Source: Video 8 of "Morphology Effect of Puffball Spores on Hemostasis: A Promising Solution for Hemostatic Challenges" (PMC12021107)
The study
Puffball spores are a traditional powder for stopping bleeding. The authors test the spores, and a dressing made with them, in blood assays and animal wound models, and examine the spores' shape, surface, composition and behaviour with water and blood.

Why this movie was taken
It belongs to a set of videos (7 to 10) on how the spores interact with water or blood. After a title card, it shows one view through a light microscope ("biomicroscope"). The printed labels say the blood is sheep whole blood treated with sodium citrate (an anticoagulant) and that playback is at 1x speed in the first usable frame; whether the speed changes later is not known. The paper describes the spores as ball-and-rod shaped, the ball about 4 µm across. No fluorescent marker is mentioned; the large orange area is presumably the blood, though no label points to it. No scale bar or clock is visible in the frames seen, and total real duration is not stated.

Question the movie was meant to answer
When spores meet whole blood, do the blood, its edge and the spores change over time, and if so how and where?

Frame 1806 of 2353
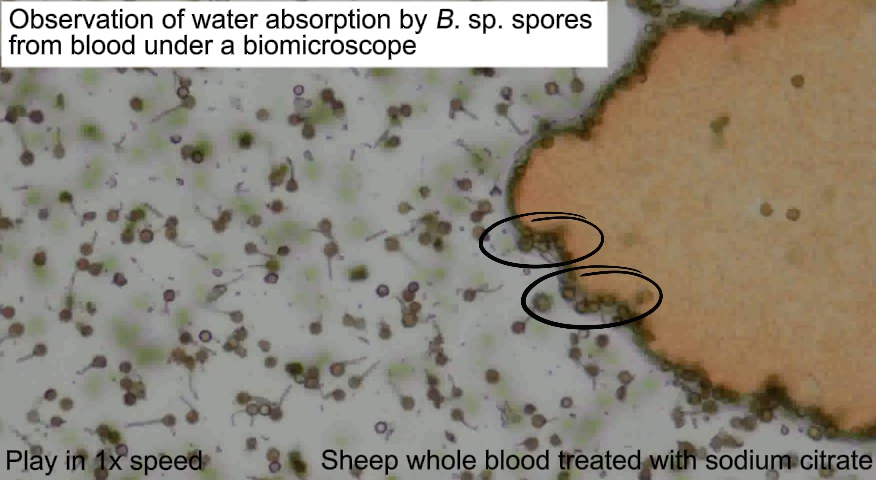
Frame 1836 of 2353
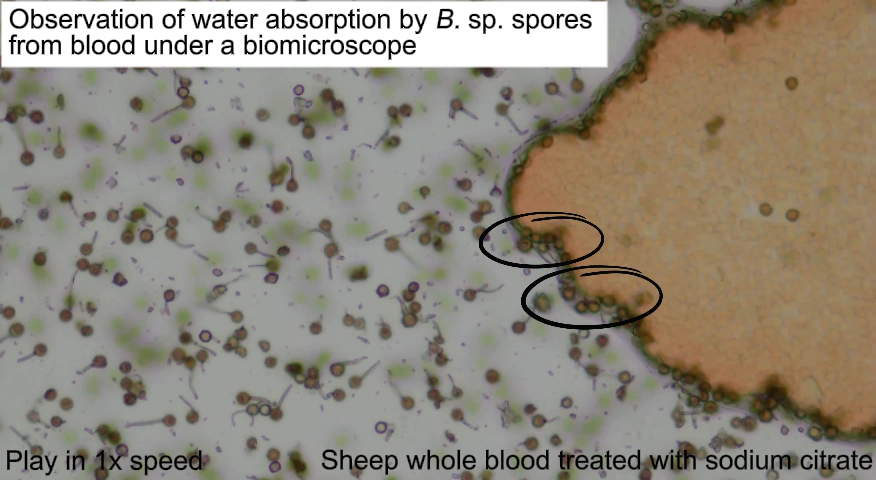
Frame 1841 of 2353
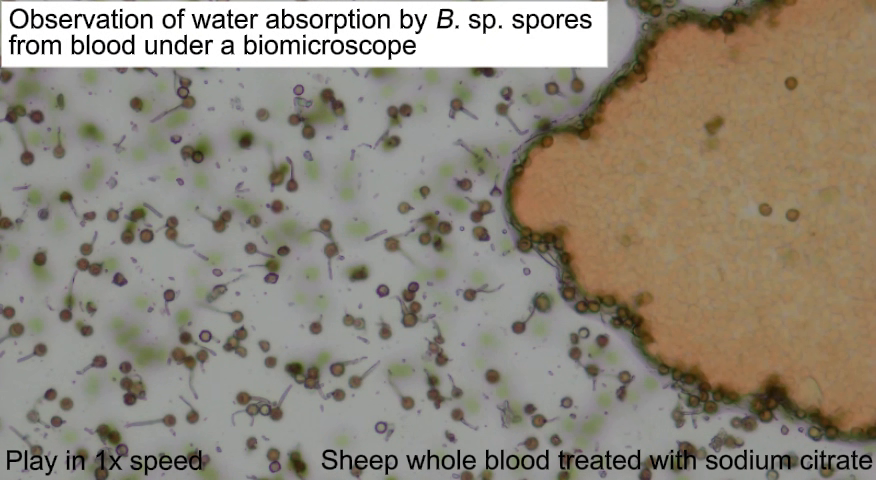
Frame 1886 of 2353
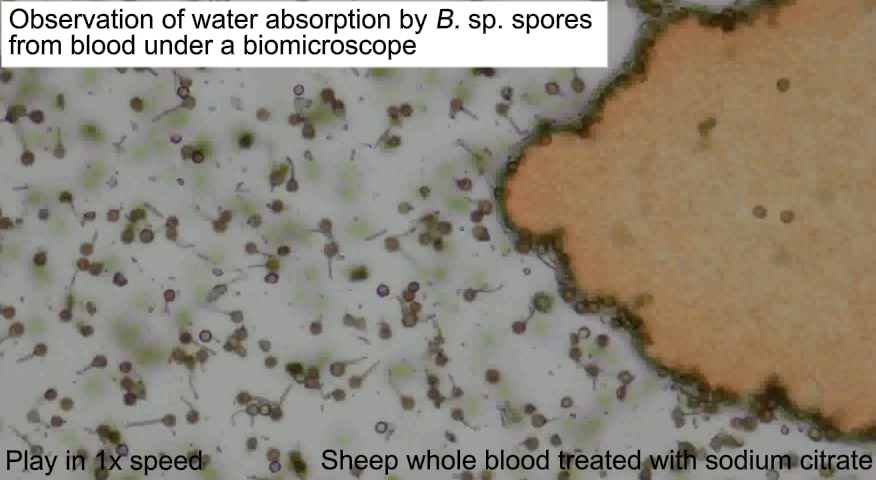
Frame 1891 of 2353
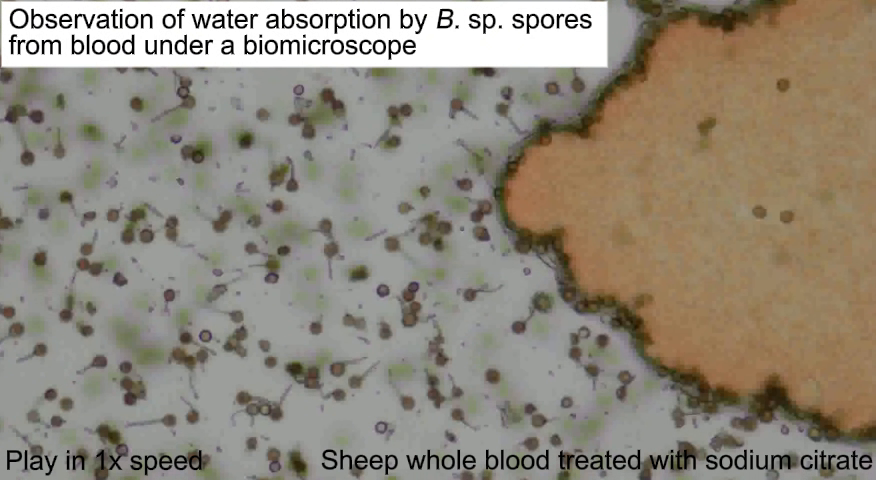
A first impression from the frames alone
Blood becomes deeper in colour behind the advancing tip, perhaps a red-cell plug that slows the front. Seen: a slight deeper-coloured patch inside the lobe at 1545 becomes broader and stronger by 1841 and stronger again by 2186-2351, while blood farther back stays paler. The first contact shows a similar band inside its margin. Established: in blood drawn into narrow spaces, red cells can outrun mean flow and collect behind the meniscus, raising resistance; drying at a fixed edge can also carry cells outward. Inference: plasma loss among spores, meniscus accumulation or drying could pack red cells at the tip and produce a slow, clot-free front. Local haematocrit would then help stop spreading even with citrate present. A thicker layer could give the same colour.

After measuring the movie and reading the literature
Blood is deeper-coloured all along its spreading edge
As blood creeps among puffball spores, the blood just inside nearly all of its visible edge is deeper in colour than blood farther back, probably because red cells crowd there, but neither the crowding nor any slowing of the blood by it has been shown.

The tests that would settle this finding cannot be run: there is no spore-free blood, no thickness measurement and no humidity control. The test of its main consequence, that a red-cell plug slows the front, could be run and gave no support.

What is seen is clear. Blood just inside the edge absorbs more light, in a haemoglobin-weighted index, than blood farther back. Across three contacts, 41 of 45 edge sectors exceed the interior by more than 1.2 times and 35 by more than 1.5 times; four sectors of the second contact do not. The band moves with the edge and holds in circle-free frames. At the rounded tip of the third contact it is 1.8-1.9 times the far blood through most of the shot. It deepens by about a fifth and broadens, but the blood behind also darkens and the ratio does not grow. The first reader was right about the colour, but the band was not slight at the start and is not special to the tip. Steady deepening is found in one contact of three.

Red-cell enrichment is the best explanation, at about 0.6. Cells and floating spores move toward the tip faster than the tip moves and slow on approach. Evidence against certainty is real. Texture flux exceeds growth in blood area in five of six windows, but only by 3-28%, and falls below it in the sixth. Haemoglobin signal grows more than tracked flow delivers in five of six windows. Lower red absorption, which would favour packing over a thicker layer, appears in most sectors of the third contact but only 3 of 9 and 5 of 18 in the other two. A thicker edge therefore remains a serious rival (0.3).

The cause is untested. Meniscus accumulation, evaporation and plasma uptake by spores are not separable; drift toward nearly still flanks keeps evaporation possible. Front speed is unrelated to band darkness in all four sector tests and not significantly related at the tip. A small effect could be missed.

Videos 7, 9 and 10 contain water only, and the dyed water of Video 7 is an ambiguous control. The source paper claims blood concentration but neither text nor any of its figures shows this band. Edge build-up of red cells is known from drying drops (PMC8405133). What remains new is the setting: a spreading blood edge among spores.

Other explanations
1. Thicker layer at the edge (open-film ridge or uneven gap), 0.3. For: gives higher absorbance; budget does not close; red OD does not fall in most sectors of contacts 1 and 2. Against: fall in red OD in contact 3; in a gap a curved meniscus would thin toward the edge; bands follow edges of every orientation. Thickness not measured.

If cells are enriched, the drivers (shares of that case, judgement only):
2. Cells outrunning mean flow behind a meniscus, about 0.4. For: texture faster than tip, slowing near it. Against: flux ratio only 0.93-1.28; still edges have the band too.
3. Evaporation, about 0.35. For: outward drift of 2-4 px per 100 frames at nearly still flanks. Against: band present at first frame of each shot, when contact began is unseen; humidity unknown.
4. Plasma uptake by spores, about 0.25. For: source reports uptake of about 4 times spore weight. Against: that is after extended exposure; no plasma fringe measured; no spore-free blood.

5. Red-cell lysis as contributor, 0.05-0.1. For: weaker texture 50-110 px behind tip at 2301 (SD 1.4-1.5 against 1.9-2.2), though not at 20-50 px (2.84). Against: paper's hemolysis ratios near zero (Figure 5); lysis alone adds no haemoglobin.

6. Focus, compression, shading, circles, below 0.05 for contact 3; more rim contamination in contacts 1 and 2. A brief frame jump near 2077 was excluded from the a check tracking but lies between windows in a check.

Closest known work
PMC8405133, Pattern formation in drying blood drops (opened, keyword passages): red cells compact at the edge of drying blood drops, more at higher red-cell concentration, fed by outward flow. Same: red-cell build-up at a blood edge. Different: drops drying on glass; here a spreading edge among spores. Left as new: only the setting and the measured band, not the kind of effect.

PMC12021107 (source, opened): claims concentration of blood by absorption, with no spatial measurement.

PMC7230880 (search opening only, not opened): bubbles and local haematocrit in a microchannel network; different geometry.

Searches for red cells behind an advancing blood meniscus gave no direct match in open papers. From memory, unverified: work on blood failing to enter capillaries because cells pack behind the meniscus.

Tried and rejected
Plug slows front: no relation at the tip or across sectors in 4 of 4 tests. Tip-only band: rejected, 41 of 45 sectors. Build-up from pale: rejected for contact 3, already about 1.8x at start. General deepening with time: only the contact 3 tip deepens steadily. Falling red OD as general proof of packing: withdrawn, fails in contacts 1 and 2. 'Cells twice as fast as front, hence accumulation': weakened by flux balance. Fixed shading: rejected. Early tracking beside drawn circles not relied on. Cyan shot of Video 7 unusable, red channel at 0.

